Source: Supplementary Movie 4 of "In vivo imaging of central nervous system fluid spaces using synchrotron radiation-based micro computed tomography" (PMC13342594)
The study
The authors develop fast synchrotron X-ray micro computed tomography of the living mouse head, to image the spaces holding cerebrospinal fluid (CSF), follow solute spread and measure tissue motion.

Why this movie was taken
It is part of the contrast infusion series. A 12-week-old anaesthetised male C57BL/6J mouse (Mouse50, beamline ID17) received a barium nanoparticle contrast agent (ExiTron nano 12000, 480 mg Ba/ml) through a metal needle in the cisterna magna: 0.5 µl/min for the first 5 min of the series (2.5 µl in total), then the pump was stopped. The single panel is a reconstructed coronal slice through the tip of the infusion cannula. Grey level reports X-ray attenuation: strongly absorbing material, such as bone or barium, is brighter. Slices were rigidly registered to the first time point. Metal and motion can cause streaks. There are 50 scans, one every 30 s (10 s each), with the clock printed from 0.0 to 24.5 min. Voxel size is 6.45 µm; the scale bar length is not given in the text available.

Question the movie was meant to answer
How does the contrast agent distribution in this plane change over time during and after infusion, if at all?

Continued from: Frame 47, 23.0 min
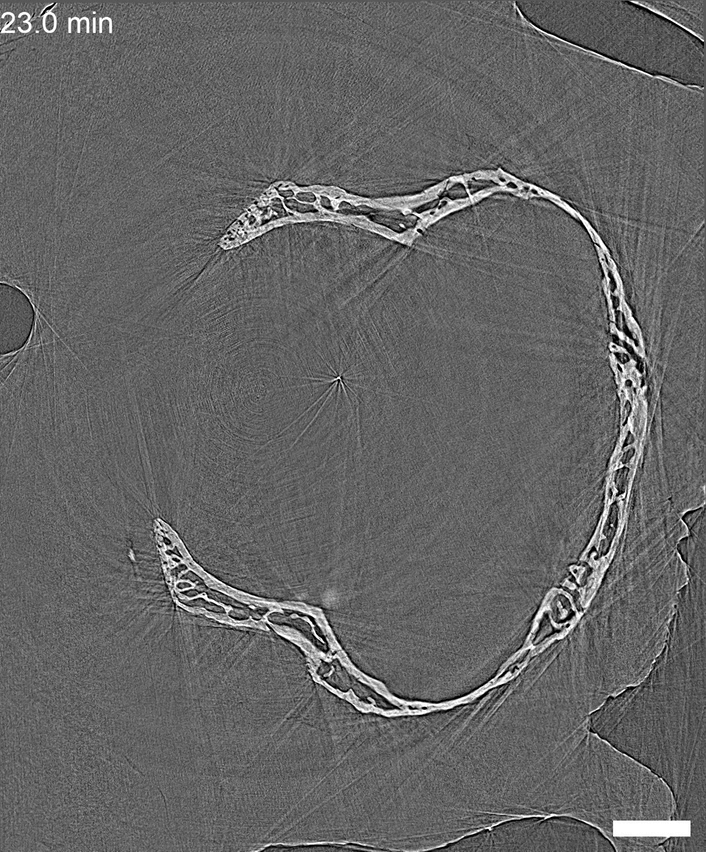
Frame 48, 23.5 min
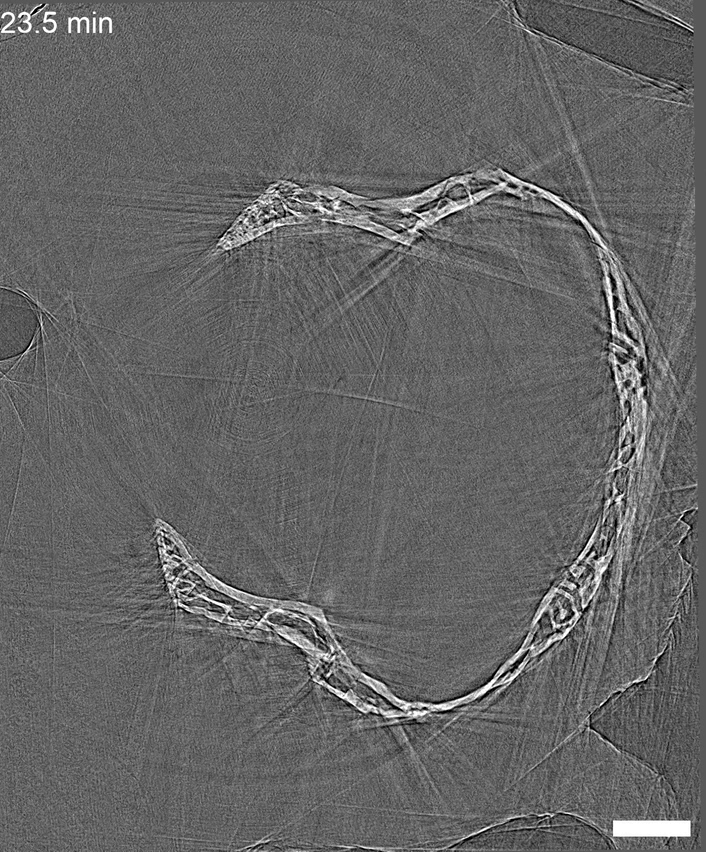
The animal's head has now moved bodily, by far the largest movement of the series. Both bone tables and the marrow struts appear doubled, the airway wall is doubled too, and a blank margin on the dorsal side shows that alignment had to shift the slice to bring the skull back into register. The skull's steady place in earlier notes was therefore its position after alignment, not proof that the head stayed still.

Doubled rather than evenly blurred bone suggests a jerk or a few distinct positions within the 10 s scan, as a gasp or lightening anaesthesia could produce; the frames cannot say which. The cannula tip no longer appears as a sharp point, leaving only faint lines nearby. It probably smeared or left this slice, so displacement relative to the brain is possible but unproven.

Only a trace of barium remains visible beside the skull on the retaining side. Motion could cause that loss, so this scan says nothing reliable about CSF clearance or brain uptake. No cleft refilling is visible.

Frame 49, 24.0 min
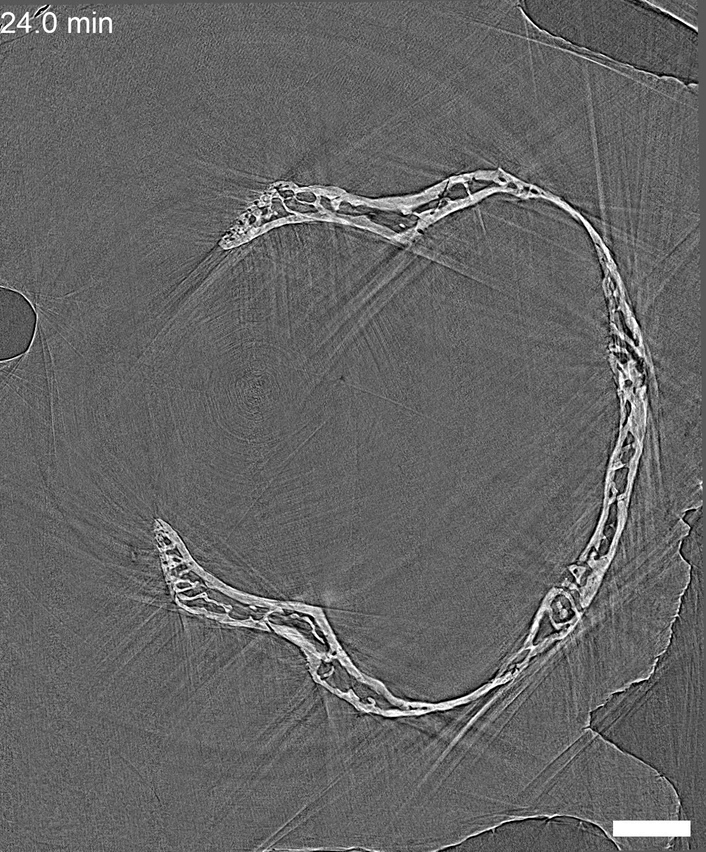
The animal's head has partly settled after the jerk. Much of the skull and the airway wall are clearer than at 23.5 min, but stretches of the dorsal bone and some marrow struts are still smeared or doubled, more so than at 23.0 min, so movement within the scan continues. A narrower blank margin remains on the dorsal side, so alignment is still correcting an offset and the head has not fully returned to its starting position. Repeated smaller movements after the jerk would fit, but the cause is still unproven.

Even with the skull clearer, the cannula tip does not reappear as a dense point; only a tiny dark spot and a faint line lie in the hindbrain region. Smearing therefore explains its absence less well, and the head has probably shifted relative to the cannula, taking the tip out of this slice.

Barium persists as a faint haze beside the skull on the retaining side, at roughly half its 22.5 min density. Blur, a small shift of the slice and real clearance could each contribute, but its survival shows that CSF clearance there is incomplete. The cleft and opposite lateral space have not refilled, and the brain shows no detectable uptake.

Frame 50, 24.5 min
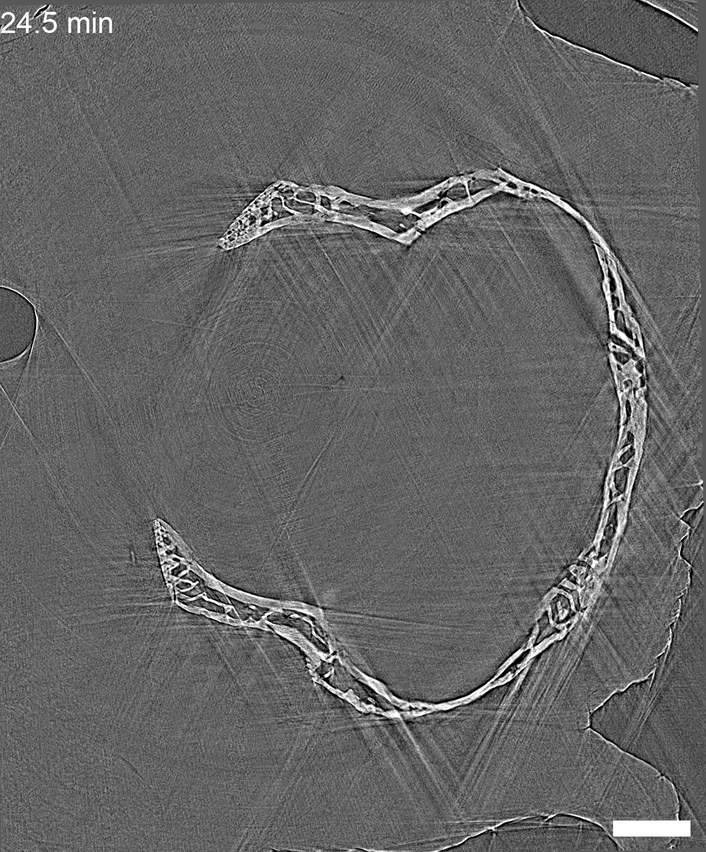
The animal's head is still moving within the scan, about as much as at 24.0 min and less than at 23.5 min. The inner and outer bone tables cross or double in places, marrow struts overlap and long streaks spread from the bone, while other parts of the skull and much of the airway wall stay sharp. The movement has therefore continued since the jerk rather than ending with it. Repeated gasps or lightening anaesthesia would fit, but remain guesses. The dorsal blank margin is similar, so the offset persists. The dense cannula tip is still missing, with only the tiny dark spot in the hindbrain, which supports a lasting shift relative to the cannula.

CSF still holds a faint barium haze beside the skull on the retaining side, so clearance from this plane is nearly but not fully complete about 20 min after the programmed pump stop. Its exact density is unreliable under motion. The cleft and opposite lateral space show no refilling, and no brain uptake is detectable, though dilute agent could be missed.

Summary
CSF surrounds the hindbrain in connected spaces, moved by secretion and by cardiac and respiratory pulsation. Infused barium shows where fluid goes, because nanoparticles diffuse too slowly to spread far in 30 s. No barium was visible in this plane until 2.0 min, when a narrow pocket filled, probably cisterna magna in the cerebellomedullary cleft. By 2.5-3.0 min, agent had reached lateral spaces beside the skull on both sides. One cleft pocket paled at 4.0 min, before the programmed pump stop, and the cleft was clear by about 6.5 min. As it emptied, dilute agent probably passed ventrally on one side, peaking faintly inside the condyle at 5.5 min. One lateral space halved about every 1.5 min and was almost undetectable by 9.0 min. The other halved about every 5 min at first, nearly stopped clearing after 15.0 min, rose briefly at 19.5 min, and left a faint haze at 24.5 min. Pulsatile mixing and movement to other levels probably explain most of the loss, since secretion over these minutes would renew only a small part of the CSF. No brain uptake was detectable. From 22.0 min the animal moved increasingly, with a large jerk at 23.5 min and continued movement afterwards, and the cannula tip was missing from this plane from then on.

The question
Yes, the distribution changes. Barium is absent at 0.0 min, appears at 2.0 min, and by 4.0 min marks the cleft and both lateral spaces while one cleft pocket is already paling. After the programmed stop it largely disappears: at 12.5 min only the slower lateral space remains clearly visible, and it holds a low, nearly steady level from about 15.0 to 22.5 min. The movie answers clearly for dense agent in this plane, but only partly for where it goes. One slice cannot separate dilution, drainage, sinking and out-of-plane movement, the densest agent exceeds the display range, dilute agent may be invisible, and one animal cannot show what is typical. The final scans, including 24.5 min, are unreliable for density because of motion.

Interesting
1. The cleft begins clearing before the programmed stop. Infusate may have been redirected along another CSF path, or delivery may have faltered. The early loss is clear, its cause uncertain. Logging line pressure and following barium mass through the whole volume would separate these.

2. One lateral space clears roughly three times more slowly than its opposite, then plateaus. Exchange or outflow may differ between sides, through anatomy, head position or off-centre delivery, and some agent may be stuck or poorly exchanged. The asymmetry and plateau are clear here; whether they are biological is uncertain. Repeating it in several mice, with cannula side and head orientation varied, would test this. A soluble tracer of low density would test whether the heavy suspension sinks.

3. The probable airway loses its bubble-like lining by 15.0 min and shifts toward the skull base by 17.5 min, before the head moves. The retaining barium pocket stops fading at about 15.0 min and briefly strengthens at 19.5 min. Breathing or anaesthetic depth may have been changing, and could alter CSF mixing. The sequence is visible, but the link is a guess. Recording respiration, ECG and anaesthetic depth, with no-infusion controls, would test it.

